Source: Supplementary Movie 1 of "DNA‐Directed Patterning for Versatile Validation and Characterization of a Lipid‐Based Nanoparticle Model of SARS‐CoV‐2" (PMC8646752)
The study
The authors make liposomes that carry the SARS-CoV-2 spike (S) protein trimer on their surface (S-liposomes, roughly 190 nm across) as a safe model of the virus, and develop ways to test the surface protein's function. Spike's known receptor on human cells is ACE2.

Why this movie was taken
It belongs to a live-cell test of the S-liposomes. 293T cells engineered to express ACE2 were plated on poly-L-lysine-coated wells, cultured overnight, then given S-liposomes labelled with the lipophilic dye DiO, imaged through a GFP filter. The single greyscale panel shows DiO fluorescence, so brightness reports liposome dye; no separate cell marker is described. Unbound liposomes remain in the medium during imaging. 10x objective, MuviCyte live-cell imager, one image every 30 min for 3.5 h (8 frames; no clock printed). Scale bar 250 µm. Individual liposomes are too small to resolve at this magnification.

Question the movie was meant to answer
How does the distribution of liposome fluorescence in a culture of ACE2-expressing cells change, if at all, over the hours after S-liposomes are added?

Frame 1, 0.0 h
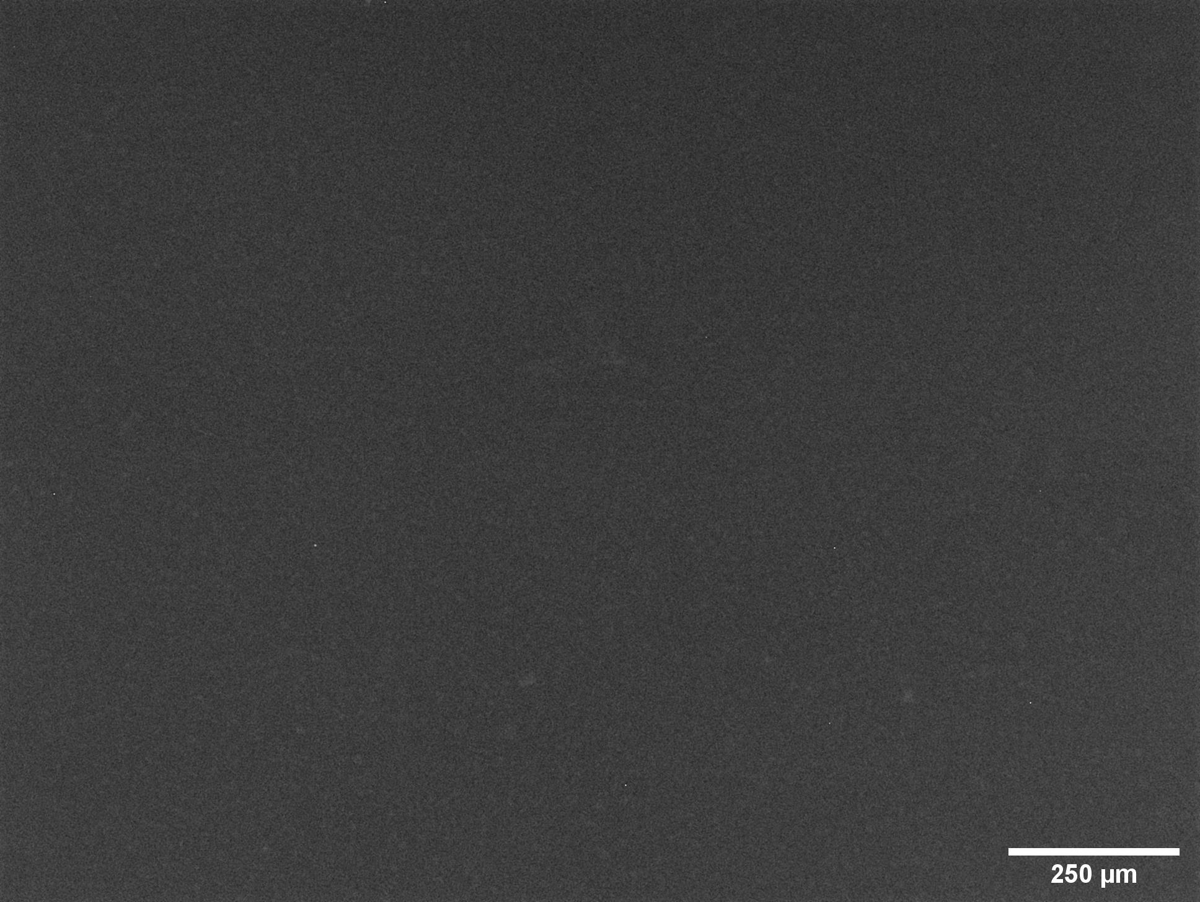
ACE2-expressing 293T cells line the bottom of this well, held by poly-L-lysine, and S-liposomes have just been added to the medium above them. ACE2 is a peptidase anchored in the plasma membrane, and the spike trimer binds it through its receptor-binding domains. A roughly 190 nm liposome carrying many spikes can in principle engage several receptors at once, so weak individual contacts add up to firm attachment. In other work, spike-bearing particles held by ACE2 are often taken up by endocytosis. The experiment asks whether the liposomes gather on the cells in this way. DiO sits in the liposome membrane, so a cell, itself unlabelled, should show up only once it has collected many liposomes or their dye.

At the start, the cells have collected almost none that can be detected. DiO signal is nearly even across the culture and no cell outlines stand out, as expected if the liposomes are still dispersed and must diffuse down to the cells, although medium fluorescence and camera offset probably add to this haze. A few very faint, roughly cell-sized patches may be early binding or autofluorescence. Later signal on cells could reflect spike–ACE2 binding, nonspecific adhesion or dye transfer, which this panel alone cannot separate.

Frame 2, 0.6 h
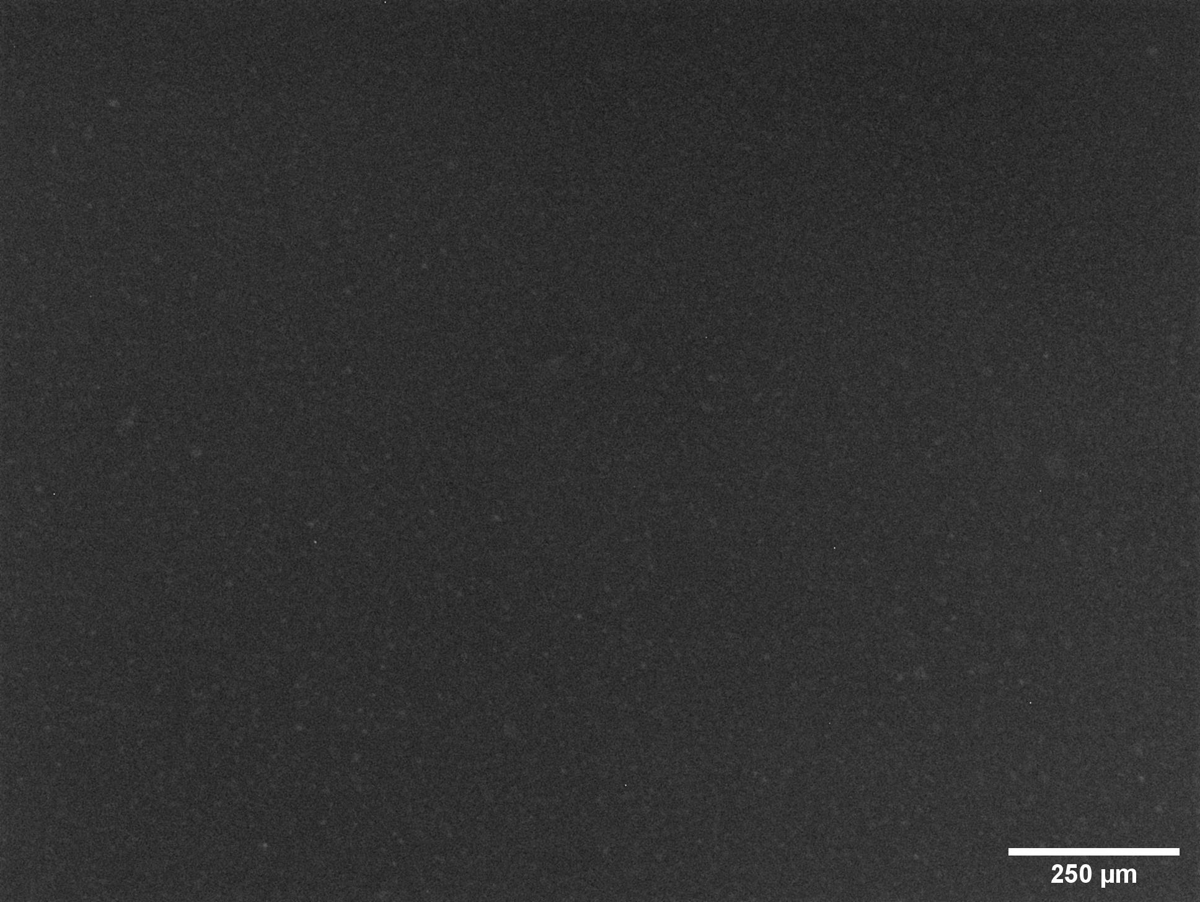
The cells have probably begun collecting S-liposomes. Across the culture DiO now marks about a hundred faint spots in some 2 mm², where fewer than ten stood out half an hour ago. Typical spots are about 8 µm wide, smaller than a whole spread 293T cell, so each is probably many particles, or their dye, gathered on or in part of a cell, although settled liposome clumps could look similar. The two clearest patches of the first frame have dimmed by about half, so that material was moving, loosely held or out of focus.

The weak signal fits slow delivery. By diffusion alone, a 190 nm particle travels only about 100 µm in half an hour, so most liposomes higher in the medium would not yet have reached a receptor. Spots differ in brightness, perhaps because cells differ in ACE2 level or exposure.

The haze between spots has dimmed by about a fifth. Capture by cells is unlikely to have cleared so much medium this soon; bleaching, settling or a focus change are alternatives. The spots have risen above their own surroundings while image noise is nearly unchanged, so they are not merely unmasked by the darker haze.

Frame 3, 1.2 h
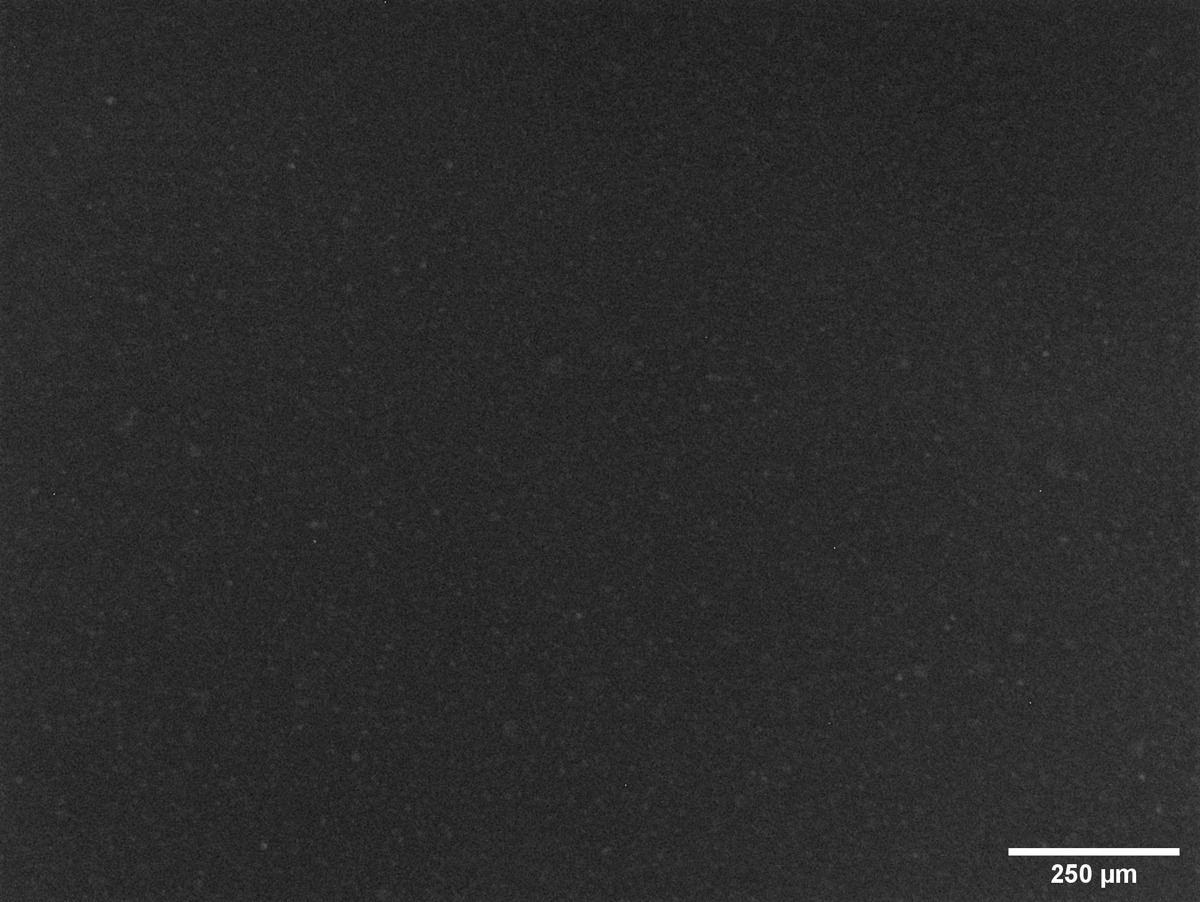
The cells seem to be holding the DiO they have gathered and adding to it. About two thirds of the earlier spots keep their places, including a small cluster that is now clearer, and many new ones have become visible, taking the count from about 100 to 160. Free liposomes would diffuse away within half an hour, so the lasting spots are probably liposomes or dye anchored on or inside attached cells. Clumps stuck to the positively charged poly-L-lysine could persist too, so this supports attachment but not ACE2 specifically.

The gain is spread across the whole culture but is uneven from spot to spot: some strengthen while others fade, perhaps as cells move or focus shifts, and the growth comes mainly from weak sites becoming detectable. Bound particles may already be entering endosomes, but surface and internal dye cannot be told apart here. The haze has dimmed slightly again, which makes spots stand out more to the eye. The tiniest fixed points are camera defects rather than liposomes.

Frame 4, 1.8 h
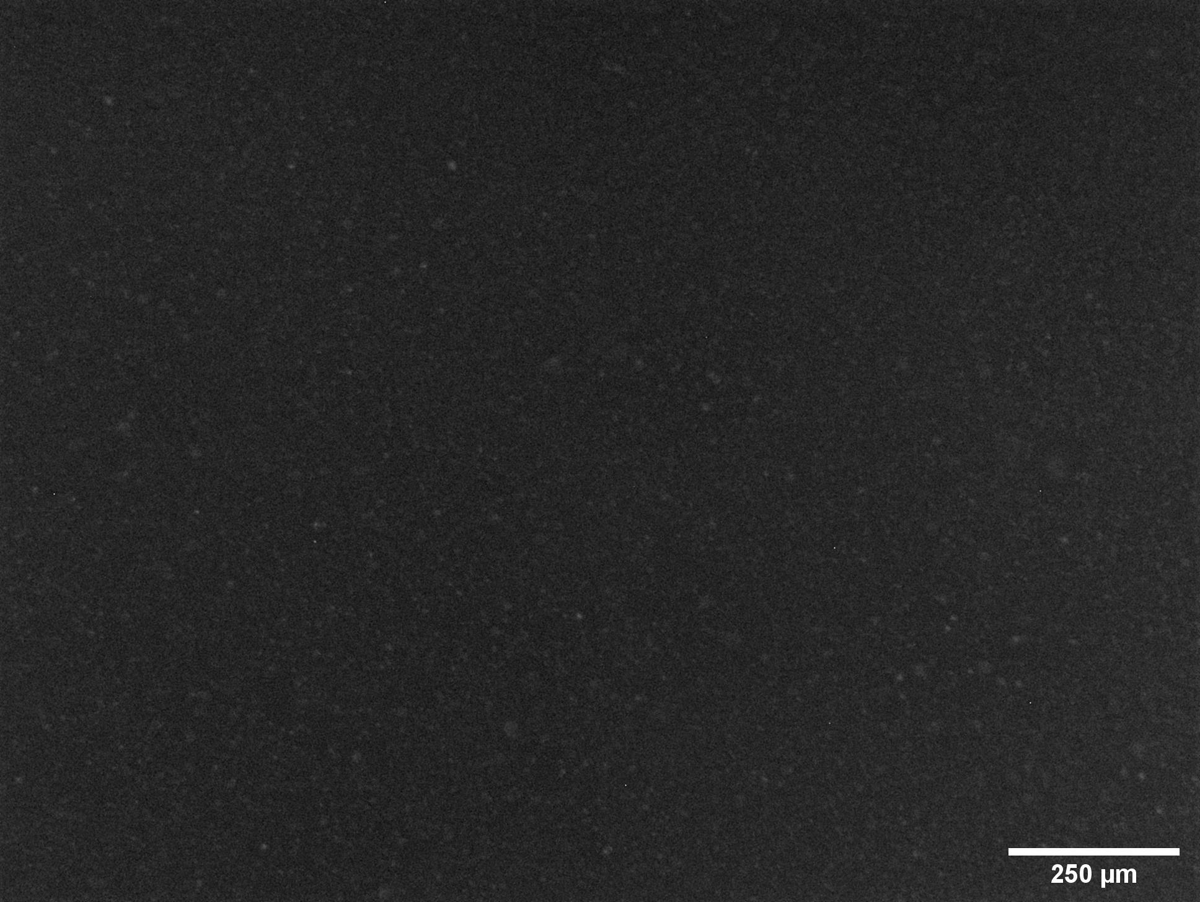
The cells keep the DiO they already hold while more sites across the culture become labelled. About three quarters of the earlier spots remain in place, including the small cluster, and the count of distinct spots has grown from about 160 to 230, with stronger speckle in every part of the field. Older spots change little on average, some strengthening and some weakening, so most of the gain comes from faint sites rising into view. That would fit continued delivery of liposomes to cells that had caught few.

One roughly cell-sized spot has brightened by more than half and is now among the brightest. That cell may have caught a liposome clump or carry more ACE2, but a cell rounding up would also concentrate its dye.

The haze has dimmed a little further. Bleaching alone fits this poorly, because anchored dye stays in the light path whereas free liposomes are exchanged with the unlit medium, so spots should fade at least as fast unless new liposomes replace the loss. Settling, drifting focus or changing medium fluorescence remain possible. Persistence of some spots for about an hour strengthens the case for stable attachment or uptake, but still does not identify ACE2 as the cause.

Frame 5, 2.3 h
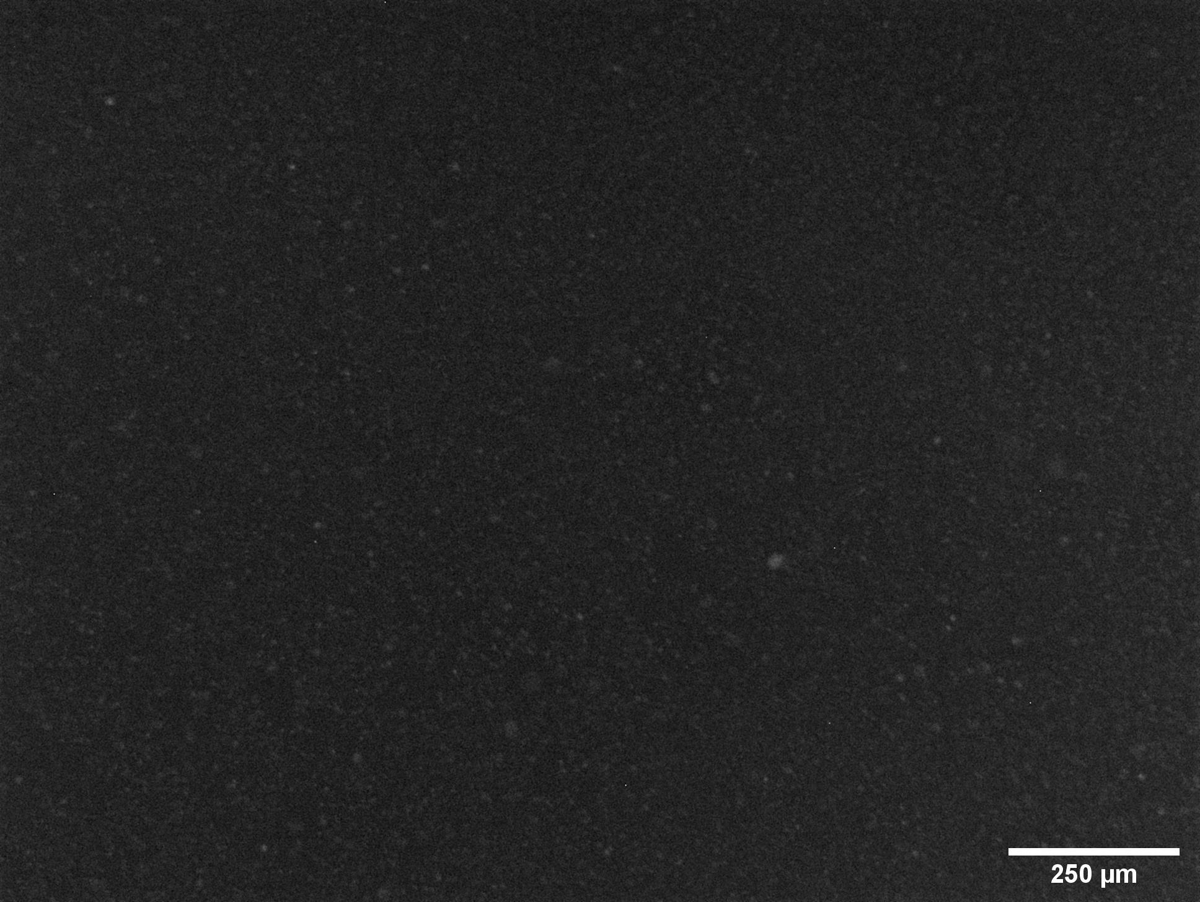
The cells are still accumulating DiO across the culture. About four fifths of the earlier spots persist, including the small cluster, while the number of distinct spots has risen from about 230 to 340 and the speckle has strengthened everywhere. Older spots gain only slightly; the growth comes mostly from weakly labelled sites climbing above background. The width of the spots has not changed, so better focus is an unlikely cause, and continued capture of liposomes or dye fits better.

The clearest single change is a new object about 20 µm across, now brighter than any other spot, where almost nothing showed half an hour earlier. Gradual binding to a cell already there should have left an intermediate signal, so this is more likely a loose, rounded or dying cell, or a large liposome clump, that settled or drifted in. Dying cells often take up lipophilic dye nonspecifically and autofluoresce, so it is weak evidence for spike–ACE2 binding.

The brightest compact spot of the previous frame has lost about a fifth of its signal and shifted about 4 µm, but remains brighter than at 1.2 h. It therefore kept most of its gain; slight flattening of the cell, loss of a loosely held clump or focus could explain the drop.

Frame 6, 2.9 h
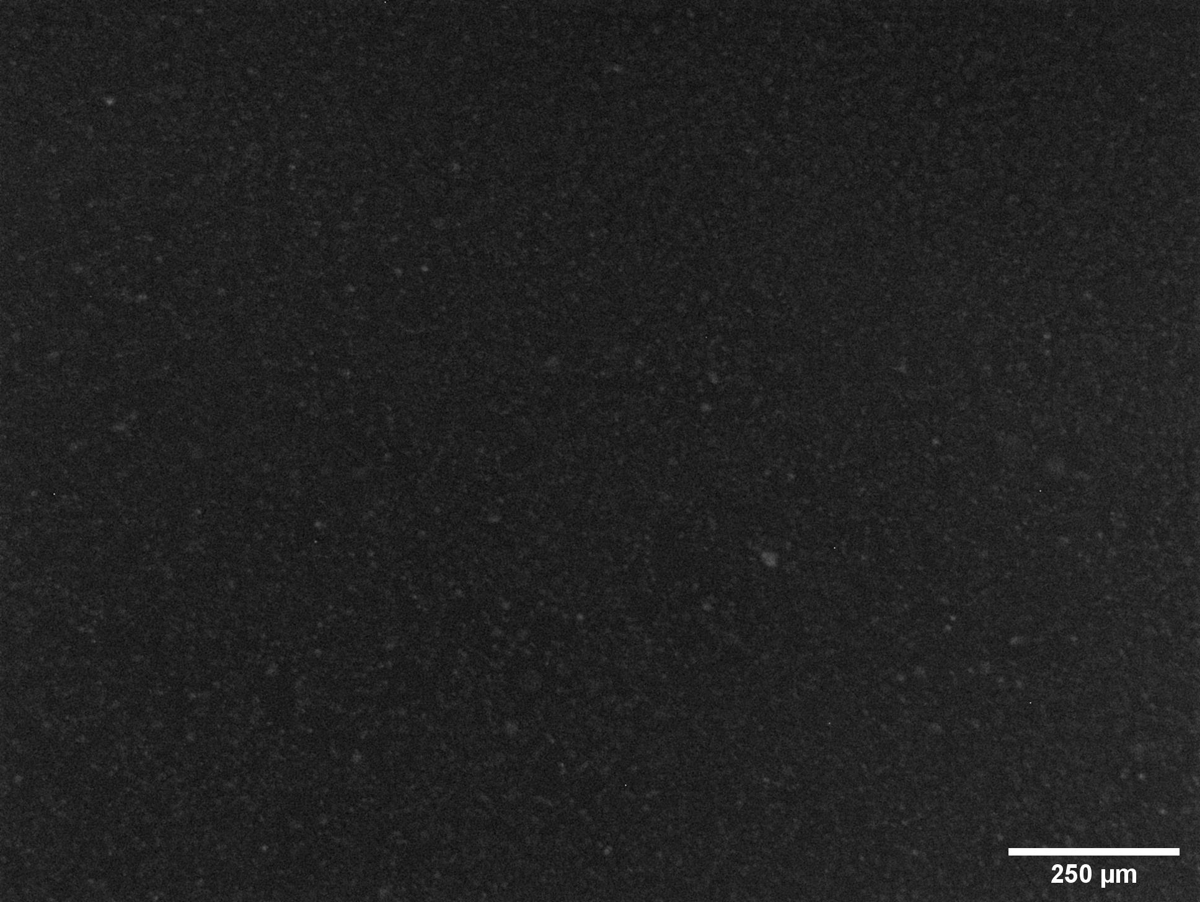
The cells keep gaining DiO, and the gain is now culture-wide enough to give a finely speckled look. Distinct spots have risen from about 340 to 520, again with stronger speckle in every part of the field, while about four fifths of the earlier spots, the small cluster among them, stay in place. Individual older spots still go up or down by modest amounts, so the increase rests mainly on many weak sites strengthening together. Capture therefore still outpaces bleaching and detachment. The steady positions fit dye anchored on or in adherent cells, either at the membrane or in endosomes.

The bright object that appeared last time is still present, so it was not simply drifting past. It has shifted roughly 10 µm, less than its own width, and looks more irregular but about as bright, with a faint hint of extra material beside it, while nearby spots have not moved. A loosely attached cell rolling or changing shape would do this, but so would a liposome clump resting on the cells. No comparable large object has appeared elsewhere, so this remains an isolated case rather than a culture-wide response to spike.

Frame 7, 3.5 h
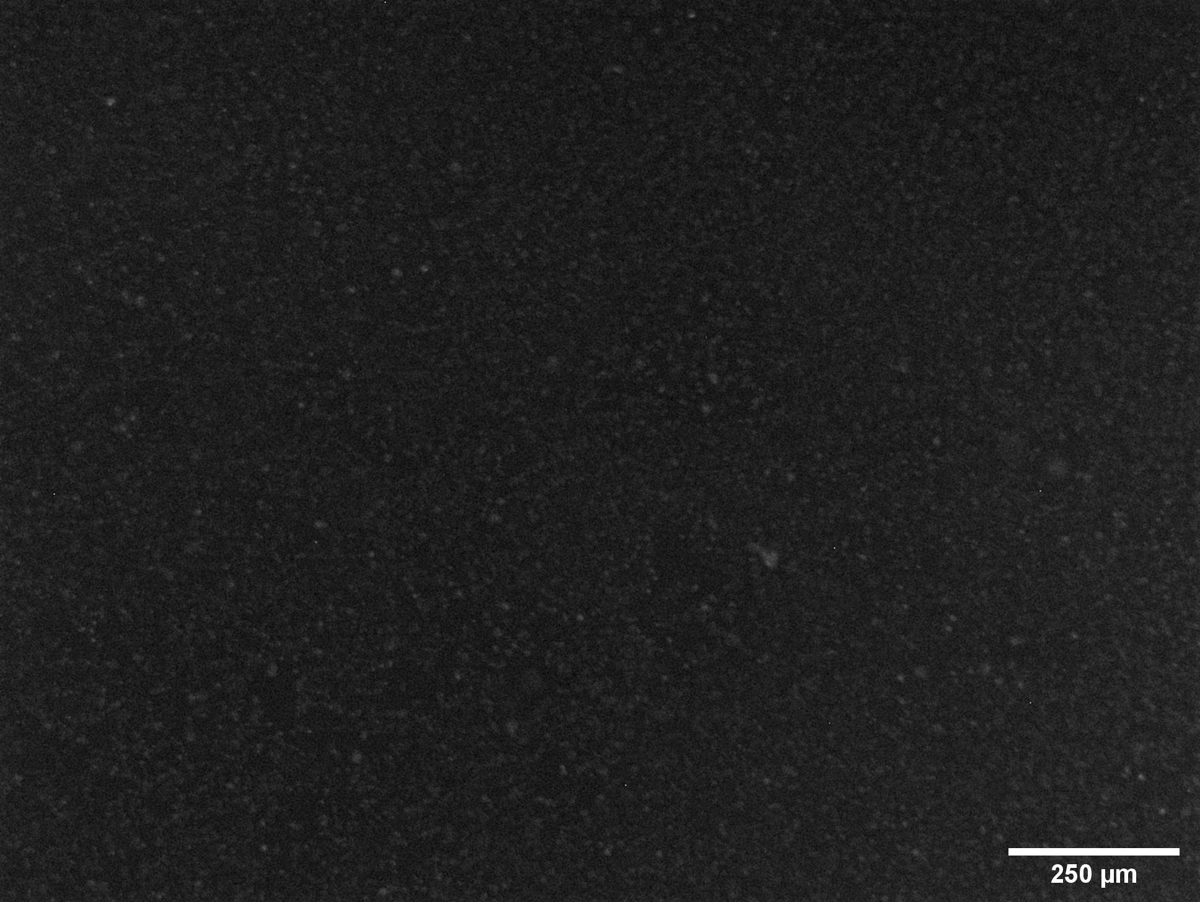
The cells are still adding DiO, with no sign of levelling off. Distinct spots have risen from about 520 to 740, the largest increase in number so far, and they are spread over the whole culture, while about four fifths of the earlier ones hold their positions. The spots catching up are mainly weak sites, whereas those labelled at 0.6 h have gained only slightly since 1.2 h. Late-reached cells or patches of membrane may still be filling while the first sites approach a balance between capture, bleaching and loss.

The bright object has stayed put but changed shape: a dimmer arm, only hinted at half an hour ago, now extends from its compact body, making it roughly 50 µm long. A loose cell reattaching and putting out a process would look like this, as would a dying cell blebbing or a liposome aggregate unfolding. The arm makes a simple rounded cell less likely.

Over the series, DiO has gone from nearly even haze to a dense pattern of faint, lasting spots about 8 µm wide. The first spots appeared early, but accumulation has continued throughout. This fits S-liposomes gathering on or in cells, but attributing it to spike–ACE2 binding needs controls lacking spike or ACE2.

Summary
S-liposomes carry many spike trimers, so ACE2 on 293T cells could hold each one through several weak bonds and then take it into endosomes. A cell shows up only after it has collected many liposomes or their DiO. At 0.0 h the cells had gathered almost none that was detectable, and DiO formed a nearly even haze. Faint spots about 8 µm wide then appeared, and their number in some 2 mm² rose at every step: about 100 at 0.6 h, 160 at 1.2 h, 230 at 1.8 h, 340 at 2.3 h, 520 at 2.9 h and 740 at 3.5 h. From 1.2 h on, two thirds to four fifths of spots kept their places from one frame to the next, as expected for material anchored on or in attached cells. Early spots gained little on average, while many weak sites caught up, so the culture became finely speckled. Over the same period the haze fell by about half. One bright object about 20 µm across arrived at about 2.3 h, shifted by 2.9 h and had an arm by 3.5 h. One further frame, not described in the notes, shows more spots still. At the stated 30 min interval that last frame is the 3.5 h image and the one labelled 3.5 h was taken at 3.0 h.

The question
DiO fluorescence moves from a nearly even haze to many small, largely stationary spots whose number and strength increase throughout the culture, without a visible plateau. Liposomes or their dye therefore probably accumulate on or in the cells, steadily but unevenly. The rise is not just an effect of the darker haze: the spots rise above their own surroundings while image noise and the contrast of fixed camera defects stay nearly constant, and spot width hardly changes, which argues against focus. In the paper's companion 40x movies of the same treatment, DiO outlines whole cells and fills puncta as the background falls, which supports reading the spots here as cell-associated; there the cell signal levels off after about 2.5 h. Those movies use the same cells and S-liposomes, so they are not controls. Surface binding, endocytosis, dye transfer and sticking to poly-L-lysine still cannot be separated at 10x. In other work, spike S1 protein entered 293T cells only when they expressed ACE2 (PMC8304749), but without controls lacking spike or ACE2 this movie does not show that this pair causes the accumulation. Lipophilic labels can also leave liposomes (PMC11936020), so DiO alone does not prove intact particles inside.

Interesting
Early spots gain little after 1.2 h while weak sites elsewhere roughly triple by 3.5 h. Sites may saturate or balance capture against bleaching and loss, while others are reached later. A few are exceptions, including one compact spot that strengthens through most of the movie. Confidence in the pattern is moderate, in its cause low. Staining surface ACE2 and a membrane marker in the same cells would test whether ACE2 predicts DiO.

One spot brightened at 1.8 h, lost about a fifth of its signal by 2.3 h, and was slightly broader at 3.5 h with its total signal regained. A cell may have rounded and respread, concentrating and then spreading its dye. Confidence is low, since focus or a passing clump would also fit. Phase contrast with a DNA marker every few minutes would decide.

The bright object and some larger, diffuse patches, one becoming clearer by 3.5 h, may be loose or dying cells that take up dye without ACE2, or liposome aggregates, with the diffuse ones possibly above focus. Confidence is low. A viability dye, z-stacks and spike-free liposomes would separate these.

